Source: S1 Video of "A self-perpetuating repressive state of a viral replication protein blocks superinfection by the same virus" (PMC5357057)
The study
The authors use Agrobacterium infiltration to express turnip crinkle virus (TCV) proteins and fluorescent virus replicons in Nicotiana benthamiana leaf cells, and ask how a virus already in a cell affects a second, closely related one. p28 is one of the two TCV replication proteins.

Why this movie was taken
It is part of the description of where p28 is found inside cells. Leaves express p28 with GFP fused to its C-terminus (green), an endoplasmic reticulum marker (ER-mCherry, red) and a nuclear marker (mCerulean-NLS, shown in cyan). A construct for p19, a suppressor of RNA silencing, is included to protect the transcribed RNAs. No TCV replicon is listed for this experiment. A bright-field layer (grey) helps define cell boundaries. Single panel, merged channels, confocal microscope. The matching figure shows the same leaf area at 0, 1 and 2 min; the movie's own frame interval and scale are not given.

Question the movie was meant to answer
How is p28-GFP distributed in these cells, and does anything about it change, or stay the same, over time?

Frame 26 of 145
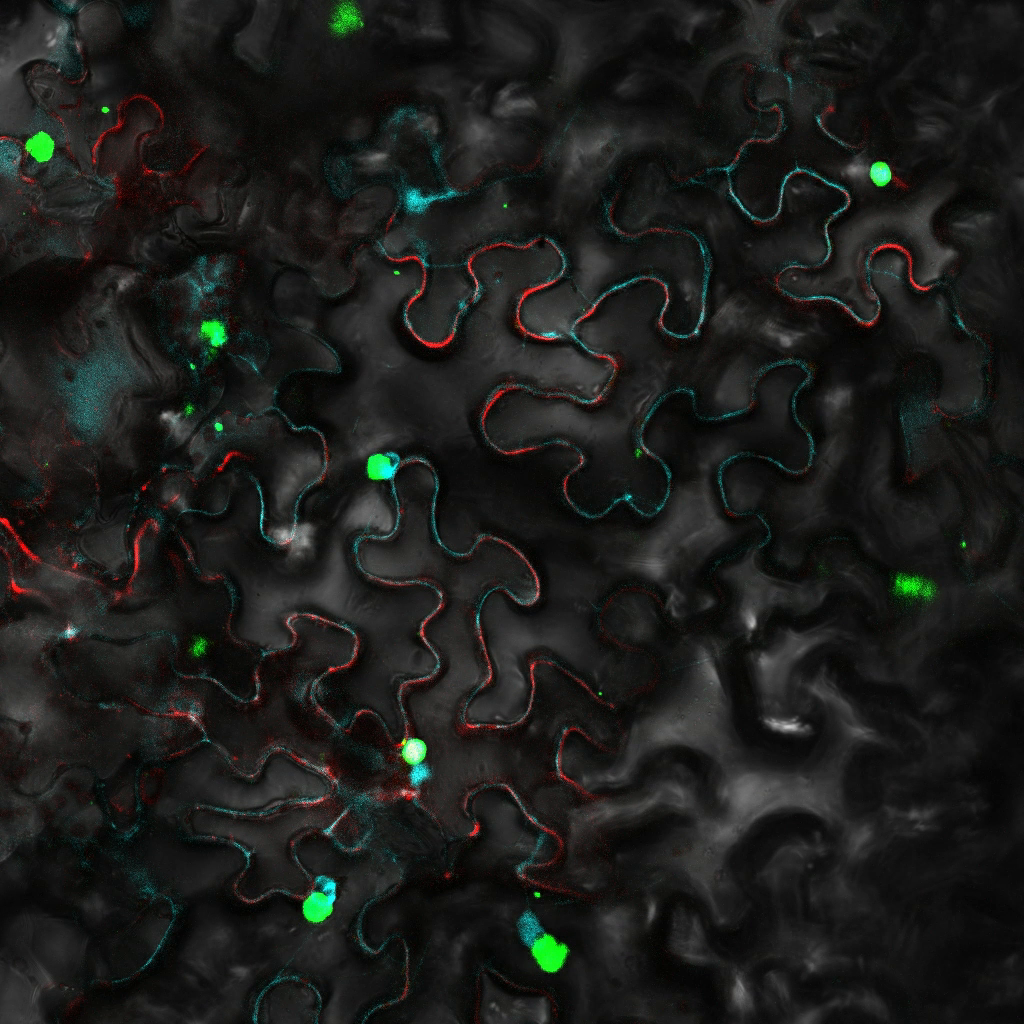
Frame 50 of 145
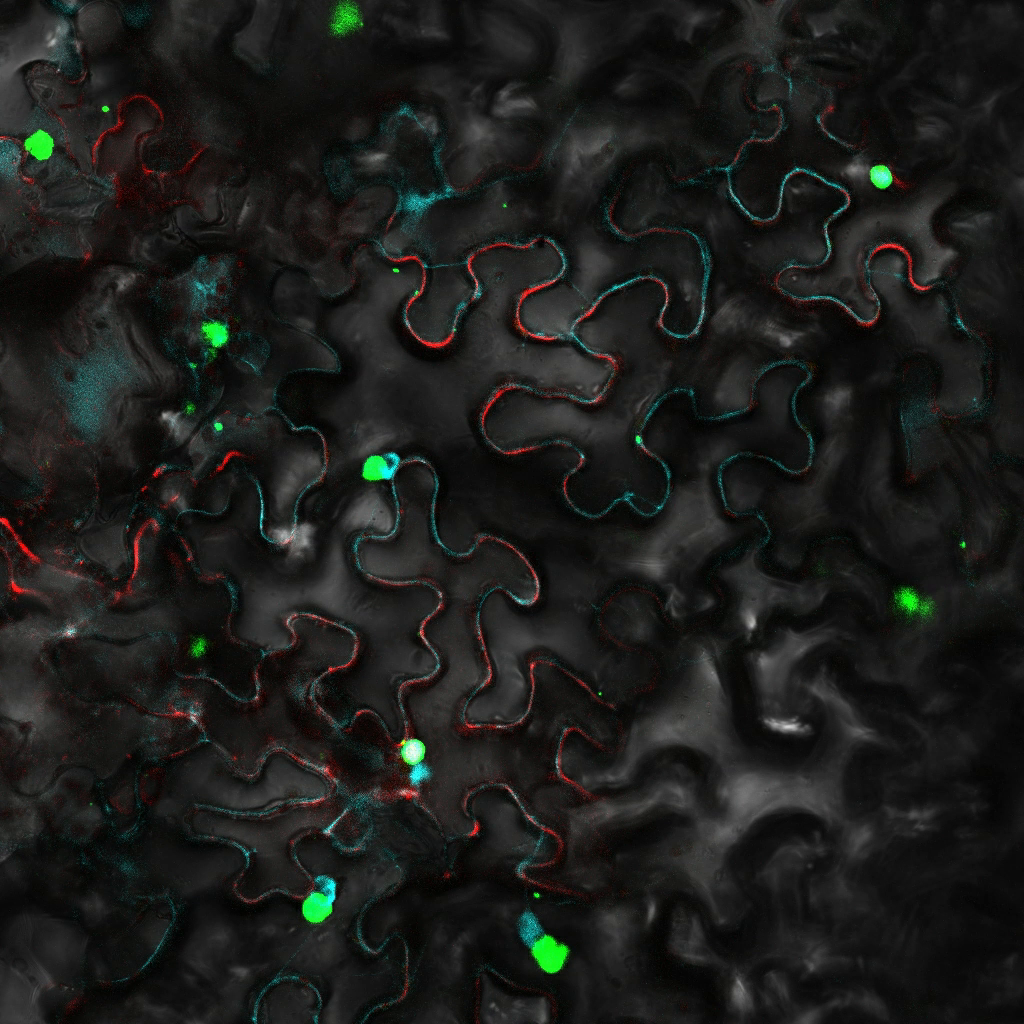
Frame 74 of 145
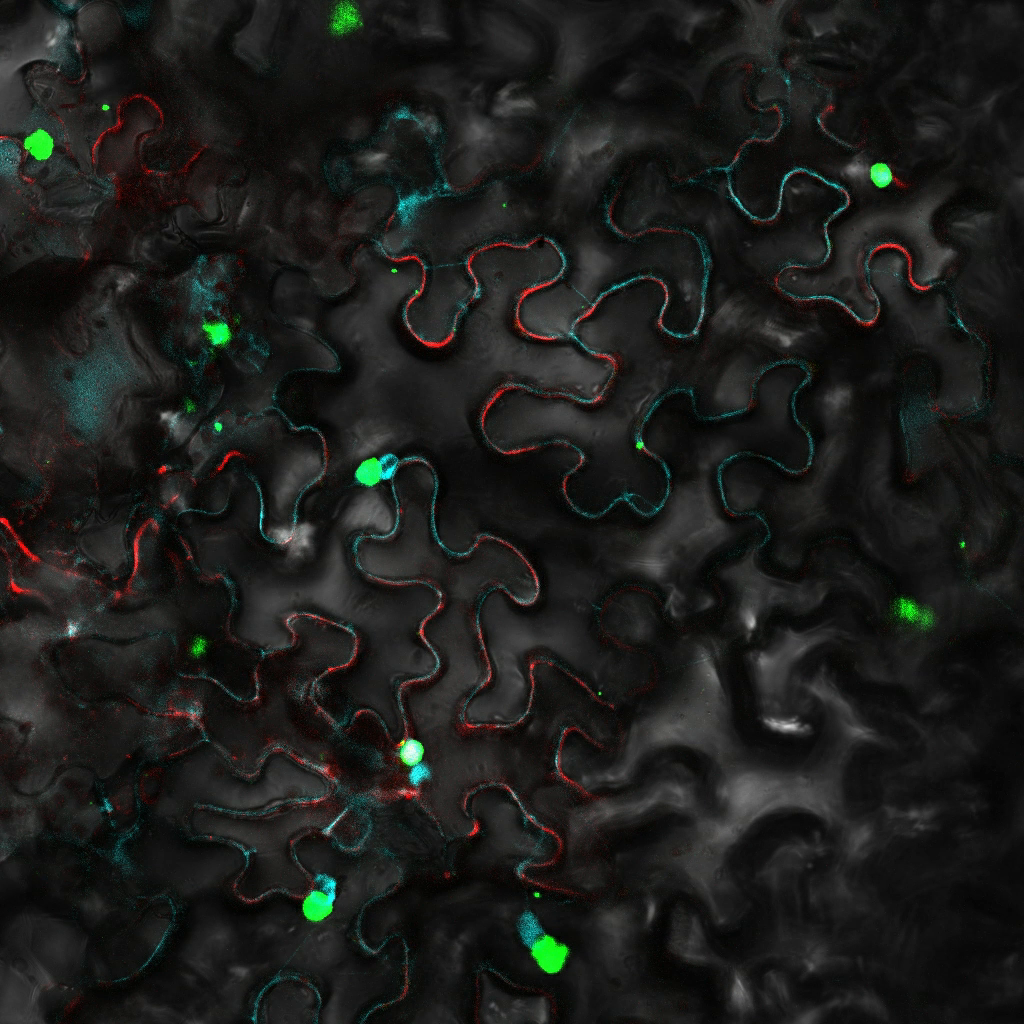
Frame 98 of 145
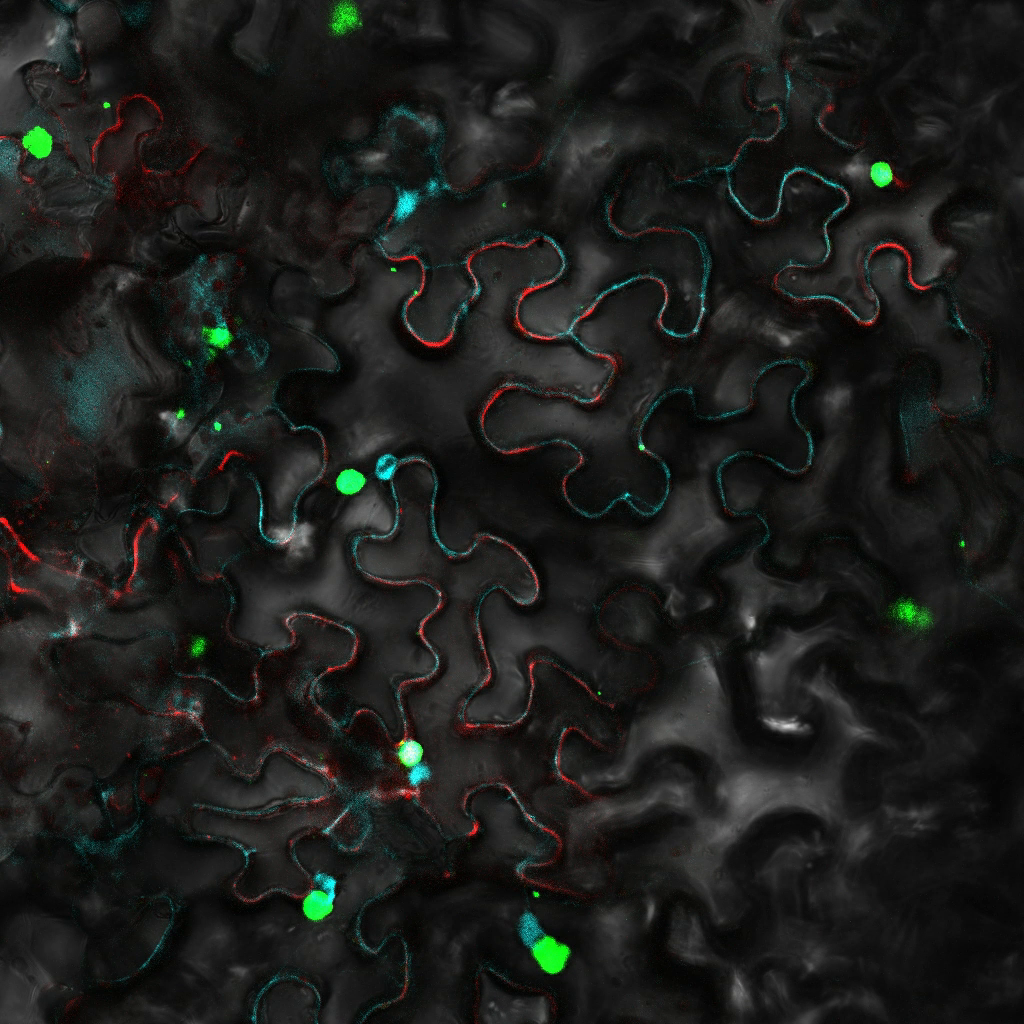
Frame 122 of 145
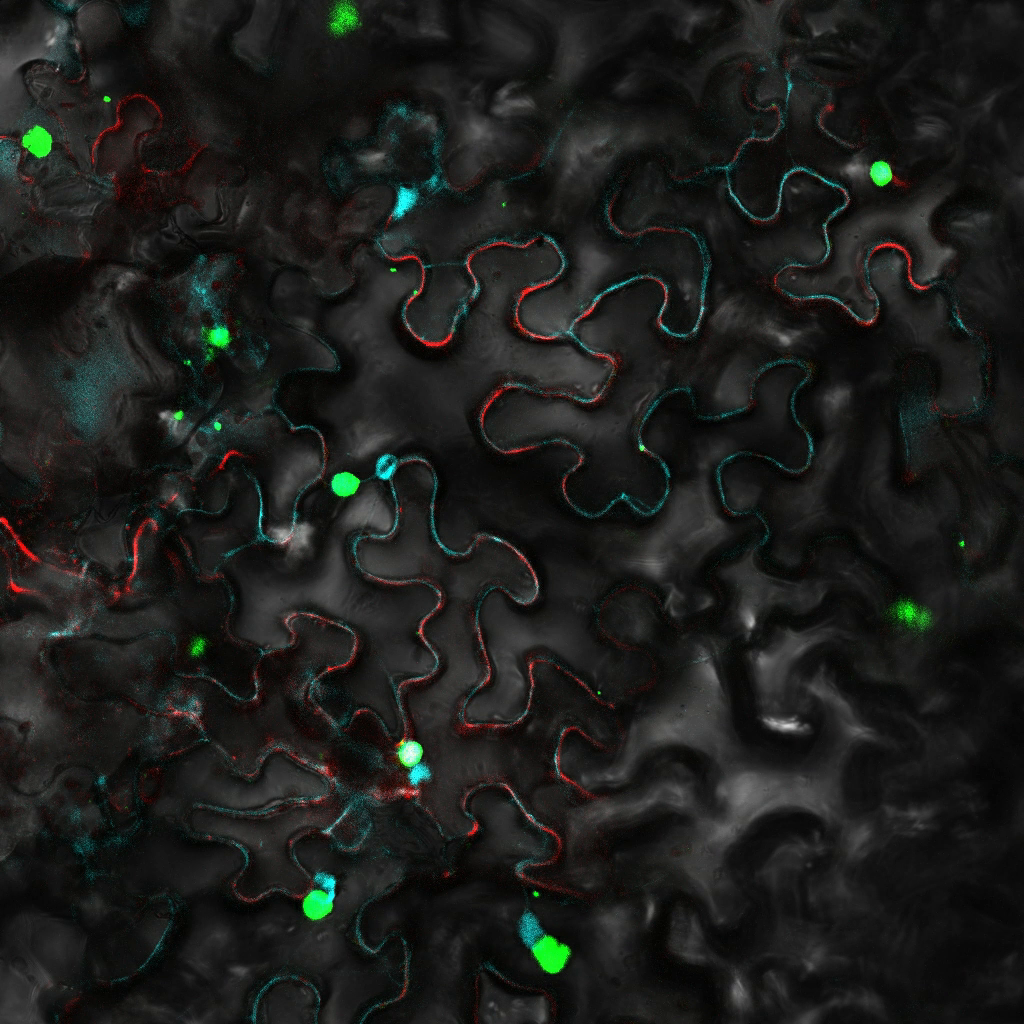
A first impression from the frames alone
A large p28 body leaves its nucleus whole while the nucleus stays in place. Frames show the p28 body overlapping its nucleus up to frame 50, only touching it at frame 74, and separated by a gap at frames 98 and 122. The nucleus hardly moves and no p28 visibly stays on it. The background does not describe this. It suggests that the contact with the nucleus can be reversed and is weaker than p28 self-cohesion, at least in this cell (inference). The other body-nucleus pairs stay together, so contact strength or local cytoplasmic force may differ between cells. Contact and separation are judged in one optical plane.

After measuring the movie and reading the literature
Viral protein body drifts off its nucleus
In 1 of 4 leaf-cell pairs that could be followed, a large body of the viral protein p28 lying over a nucleus moves away whole within about two minutes; the paper itself describes this same event as 'focus a'.

What is missing comes first: no z-stack, no drug treatment and no inert inclusion exist here, so neither contact nor the moving force can be tested.

Turnip crinkle virus p28 fused to GFP gathers into bodies as large as nuclei. The first reader noticed one sliding off its nucleus, and that is really there. The file contains only seven different images. In four the body overlaps a cyan nucleus, in the fifth the outlines abut, and in the last two there is a gap of 12 then 18 pixels (second segmentation), about 8 µm by the Fig 3B bar. The field drifts 2 pixels, the nucleus shifts 6 at most and the body travels about 36. The freed nucleus shows no green beyond its own cyan. This is 1 of 4 pairs; the other 3 stay together.

The interpretation is only partly supported. Separation in one plane is seen. Reversibility is not shown in this movie, and nothing measures adhesion or self-cohesion. Evidence pointing the other way deserves stating: 3 of 4 pairs persist, 4 of 9 large bodies touch a nucleus, and 2 of 5 in Fig 3A sit beside one. That could mean weak attachment, or simply that cytoplasm, and whatever floats in it, collects around nuclei.

The simpler account is a free inclusion carried off by ordinary cytoplasmic movement. At frame 122 a thin thread links body and nucleus and beats 97% of 1,500 control paths on mean brightness; at frame 98 it is not convincing. That it is cytoplasm, and that streaming pulls, is inference. Inert reovirus inclusions drift with streaming in this plant without binding myosin (PMC4591342), although those were much smaller.

The other two movies give one similar event each, without a nuclear marker and with replicon-induced foci. In S2 a focus retreats from a nucleus-like body (the gap is inflated by a shrinking mask). In S3 a focus backs off, touches again and leaves, correcting my earlier statement that S3 showed no separation.

The source paper already reports the event: focus a 'overlapped with the nucleus of the resident cell at the beginning but became clearly separated two minutes later', and Fig 3B arrows this very body. S3 Fig was unavailable. What remains as new is measurement: the gap, the count and a faint thread in one image.

Verdict: a true observation, already described and illustrated by the authors, with an over-extended inference about contact strength. Low interest.

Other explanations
1. Never in contact, only overlapping in projection. For: single plane, mixed colours in the overlap, and the paper says only 'overlapped'. Against: outlines abut at frame 74. Not excluded, about 35%; compatible with the best explanation, so the figures overlap.
2. Specific adhesion to the nucleus that is then broken (first reader's version). For: 3 of 4 pairs stay together; 4 of 9 large bodies touch a segmented nucleus; in Fig 3A 2 of 5 bodies sit beside a DAPI nucleus by eye; in S3 a focus returns to the nucleus-like body once. Against: no bond was measured; the nucleus is also where cytoplasm collects, so neighbours are expected; no retained p28 seen. About 20%.
3. Drift, focus or video artefact. Against: 2 px drift, other pairs steady, body stays sharp. Under 3%.
4. Nucleus moves instead. Against: body moves about 36 px, nucleus about 6 px at most. Under 3%.

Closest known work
Nearest: PMC5357057 (source, opened): same cell, same event, described and arrowed. Left over as new: only the gap measurements, the count 1 of 4, and the faint thread at frame 122.
PMC4591342 (opened): inert viral muNS inclusions move with streaming in N. benthamiana without binding myosin; smaller bodies, no nucleus separation in the passages read.
PMC3568708 (opened): review; tobacco mosaic virus inclusions move within the cell and co-localise with microfilaments; different virus.
PMC5788904 (opened): follow-up p28 model; passages read do not address nuclei or mobility.
PMC13680970 (opened): indirect and passive organelle motion in the same leaf cells.

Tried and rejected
- Drift, focus change, or nucleus as the mover: rejected.
- Blue-only nuclear threshold: unreliable, contaminated by the body's cyan display.
- Straight-line thread profile: inconclusive. First path test: two of three controls invalid because they ran through bright objects. Replaced by 1,500 controls: frame 122 passes, frame 98 does not on its mean.
- Gap counts for all 9 bodies: unstable for bodies without a clear nucleus; not used.
- Rejoining in the main movie: none in 7 images. One renewed touch in S3, without a nuclear marker.
- Literature searches 14, 15, 18, 19, 24: no closer case of an inclusion leaving a plant nucleus.

